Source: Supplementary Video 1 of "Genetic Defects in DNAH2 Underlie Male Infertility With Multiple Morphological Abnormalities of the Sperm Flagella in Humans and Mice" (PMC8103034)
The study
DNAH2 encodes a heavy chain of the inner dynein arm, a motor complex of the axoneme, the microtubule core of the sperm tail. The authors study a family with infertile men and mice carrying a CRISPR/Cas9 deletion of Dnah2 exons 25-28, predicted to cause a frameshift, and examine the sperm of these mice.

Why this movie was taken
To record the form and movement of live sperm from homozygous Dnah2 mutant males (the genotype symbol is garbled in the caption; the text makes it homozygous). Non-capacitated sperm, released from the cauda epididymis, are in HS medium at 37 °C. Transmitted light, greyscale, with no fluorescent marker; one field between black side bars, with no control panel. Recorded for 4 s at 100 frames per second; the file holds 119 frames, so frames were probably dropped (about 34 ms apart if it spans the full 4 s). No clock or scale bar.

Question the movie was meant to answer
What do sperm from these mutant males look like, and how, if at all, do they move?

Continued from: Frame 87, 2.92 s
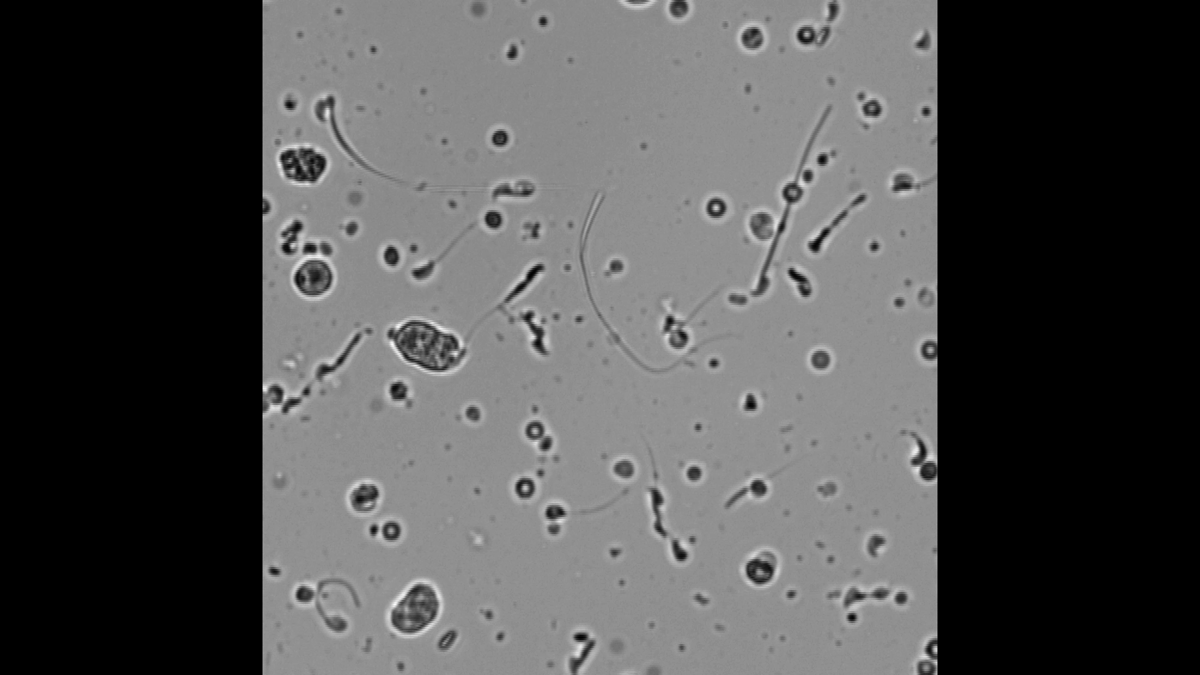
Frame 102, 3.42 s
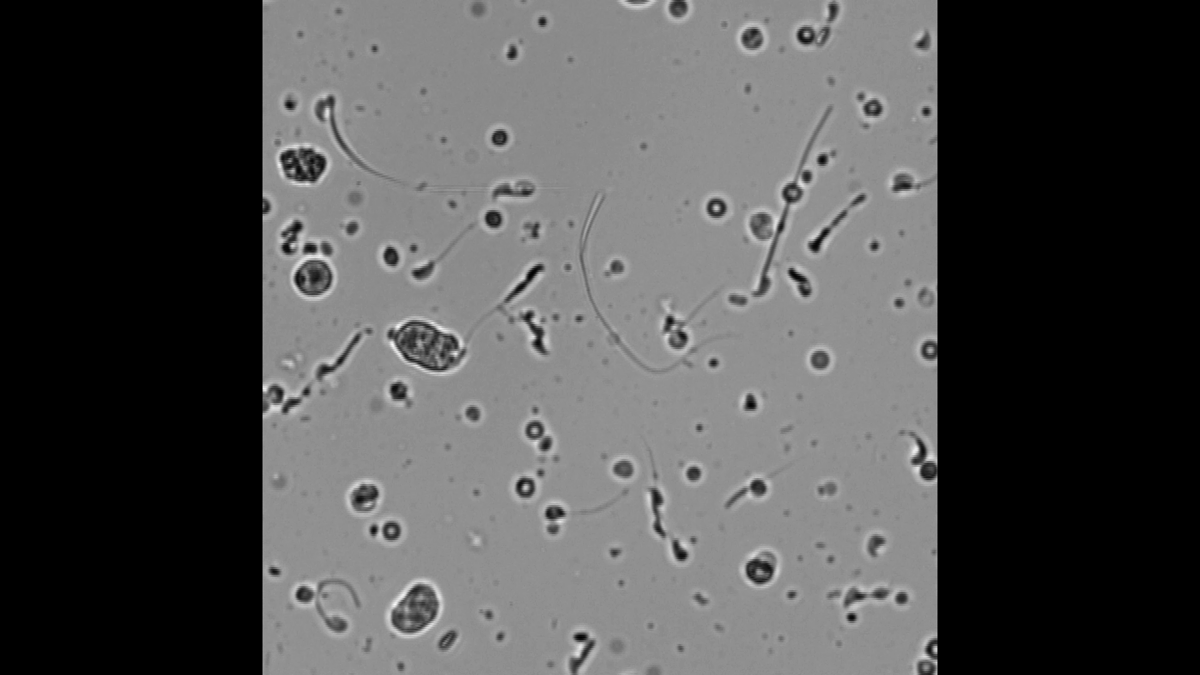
The mutant sperm show no beat through another half second: no flagellum passes on a bend. The stout tail still reverses about five times, then quiets toward the end of the interval, and the straight sperm keeps flexing throughout. The fluctuating strength of the trembling suggests unsteady motor output.

The long central tail keeps both its arc and its forked end. The two lines of the fork hold constant spacing, whereas loose, frayed fibres should waver independently. The fork is therefore more probably the optical edges of one thicker, out-of-focus segment, perhaps midpiece, or a tail folded on itself, meeting the thinner tail at a fixed angle.

In men, loss of the inner-arm heavy chain DNAH1 strongly disorganises the axoneme and gives short, curled or irregular tails with almost no motility, although about half of the sperm are alive (PMC5814398). Mice lacking Dnah1 can be milder, with poor motility but near-normal form in one line (PMC5814398). A dual role for DNAH2, in force production and axoneme stability, could explain why malformed and longer tails alike fail to beat here.

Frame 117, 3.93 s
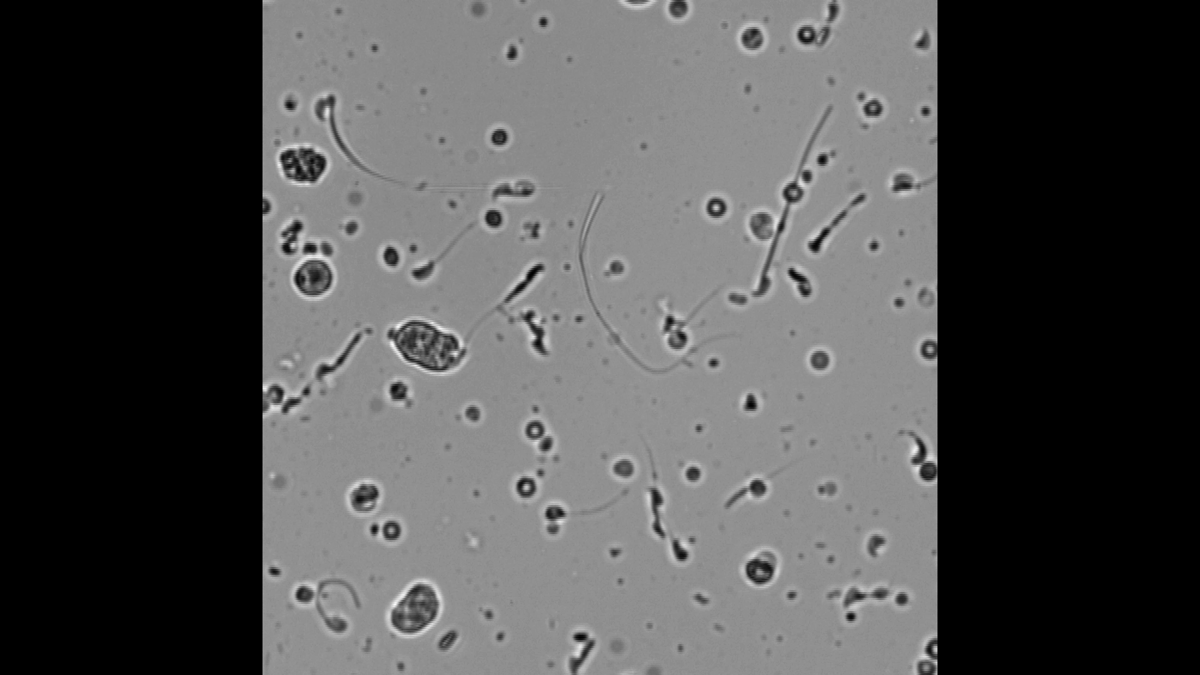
The mutant sperm end this half second without a beat, and two of them still tremble. The stout tail flexes in a few quick reversals while its head end tilts further outward about the kink, by about a tenth of a head length since the start. That slow tilt is probably passive. The straight sperm also keeps flexing. The fine parallel lines of the stout-tailed sperm's principal piece stay parallel, so they are more probably diffraction around one tail than frayed doublets.

Across about 4 s, the stout tail has reversed some sixty times and the straight one some thirty times. The stout tail favours a rhythm near 12 per second, although the true rate could be higher because frames were dropped, while the straight tail shows no clear rhythm. The other tails, mostly short, thickened or bent, show no comparable flexing.

Because longer tails fail too, shortening alone is not the cause. Losing DNAH2 probably removes inner-arm force and also destabilises the axoneme during tail assembly, leaving weak sliding in a few cells. Electron microscopy could test that structural defect, while viability staining and wild-type controls would be needed to rule out cell death or poor handling in the rest.

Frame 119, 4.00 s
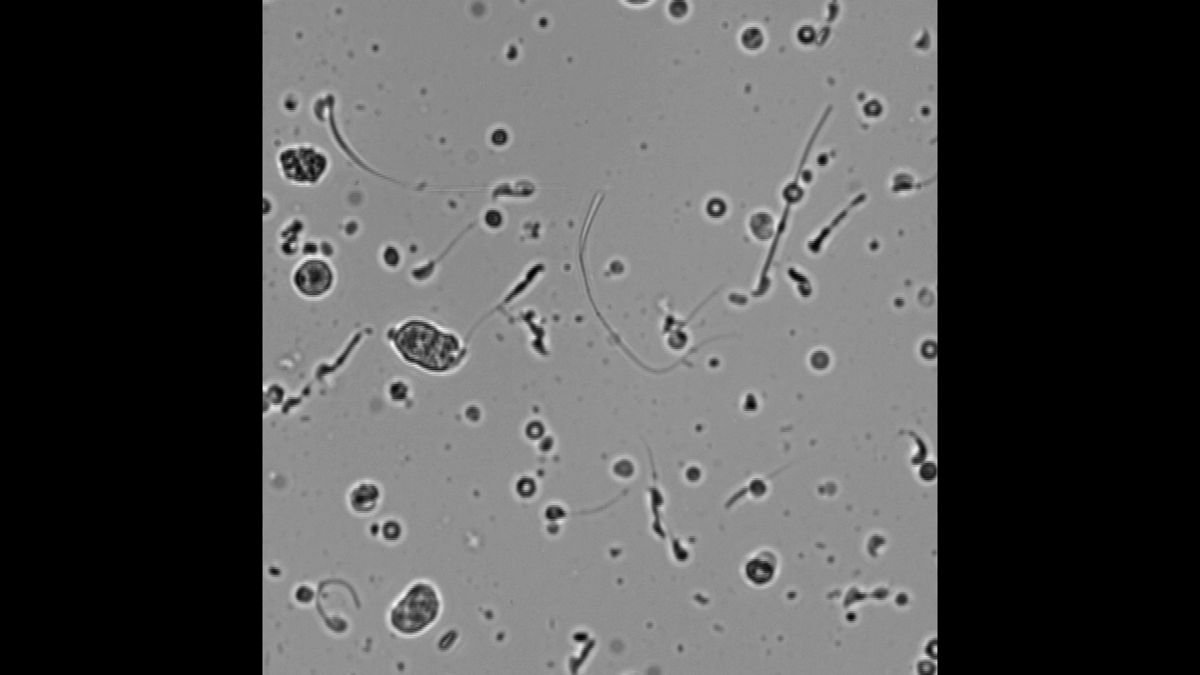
The mutant sperm still show no beat in this last 0.07 s. The stout tail flattens slightly from its bowed shape as its head end rocks the other way, so its trembling lasts to the end, while the straight sperm is momentarily quiet. The long central tail and the short-tailed cells keep their shapes. So short an interval adds little by itself, but it completes about 4 s without a propagated beat in any tail.

A sperm held only by its head can still beat, but a tail stuck along its length may not, and many bodies here move so little that they may have settled on the glass. Adhesion would not explain the short, thickened and bent tails, however, nor why the two flexing tails fail to build a wave. Loss of DNAH2 disturbing both axoneme assembly and coordinated dynein-driven bending remains the most likely link between form and immotility, though this movie cannot separate the two or show that the still cells are alive.

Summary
Mouse sperm swim when ATP-driven axonemal dyneins slide microtubule doublets and restraints within the axoneme turn that sliding into travelling bends. DNAH2 belongs to the inner arm, which helps shape those bends. At 0.00 s the mutant sperm already look malformed: most have short, thin stubs, thick beaded segments or a hooked-back tail, and only a few have long flagella. Through 4.00 s no tail passes on a bend and no cell swims, although normal sperm in this medium beat about four to five times a second (PMC4354980).

Two sperm are not still. The stout-tailed sperm and the straight sperm with a round body on its tail tremble throughout, each flexing in a standing shape with its ends moving against its middle. The movement covers about a seventh of a head length or less, strongest in the stout tail at 1.93–2.44 s, and reverses within a frame or two. Fixed cells around them do not shake, and free bodies and the long central tail move slowly and smoothly, so weak residual dynein activity is more likely than passive motion. The stout tail's head end also tilts slowly outward, which is probably passive. Losing DNAH2 probably weakens both tail assembly and coordinated bending, because the longer tails fail too, but viability and adhesion to the glass were not tested.

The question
Sperm from these mutant males mostly have short, thickened, beaded or bent tails, with a few longer ones, and none swims. The form is plain at 0.00 s. Comparing 0.00, 1.56, 2.92 and 4.00 s shows the hooked tail and the stubs keeping their shapes, the long central flagellum only swaying slightly, and no cell progressing. Consecutive frames, such as 0.27 and 0.31 s, show the trembling of the stout tail.

The movie answers clearly how this field looks and moves: there is no propagated beat, only local trembling in two cells and slow passive shifts elsewhere. It answers only partly whether losing DNAH2 is the cause. It has no wild-type control, viability stain or ultrastructure, covers one field, and cannot separate motor failure from faulty assembly, or exclude cell death or sticking in the still cells.

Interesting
First, the two trembling tails suggest that some mutant axonemes still generate sliding but cannot propagate it. The stout tail favours a rhythm near 12 per second, or faster if dropped frames disguise it. My confidence is high that they flex and moderate that dyneins drive it. Full-rate imaging with a dynein inhibitor, and ATP reactivation of demembranated sperm, would test it.

Second, one beaded sperm seems to hinge. Its thick segment and thin tail shift slowly sideways relative to the dense terminal piece between 0.00 and 4.00 s, by about a tenth of a head length, with little bending of either part. This could mean a weak head–tail or midpiece junction yielding to gentle flow, since many free bodies drift the same way. My confidence in the cause is low. Controlled flow and electron microscopy of the neck would test it.

Third, many short tails have thick, lumpy segments beside thin ones, which could reflect a disorganised mitochondrial sheath or retained cytoplasm. Large granular cells and many small round bodies accompany them, perhaps immature germ cells, leukocytes and shed cytoplasm. The lumpiness is clear but its cause and these identities are uncertain. Mitochondrial dye, fibrous sheath antibodies, germ-cell and leukocyte markers, and comparison of testis with cauda sperm and wild-type counts would show whether the defect arises in assembly or later breakage.

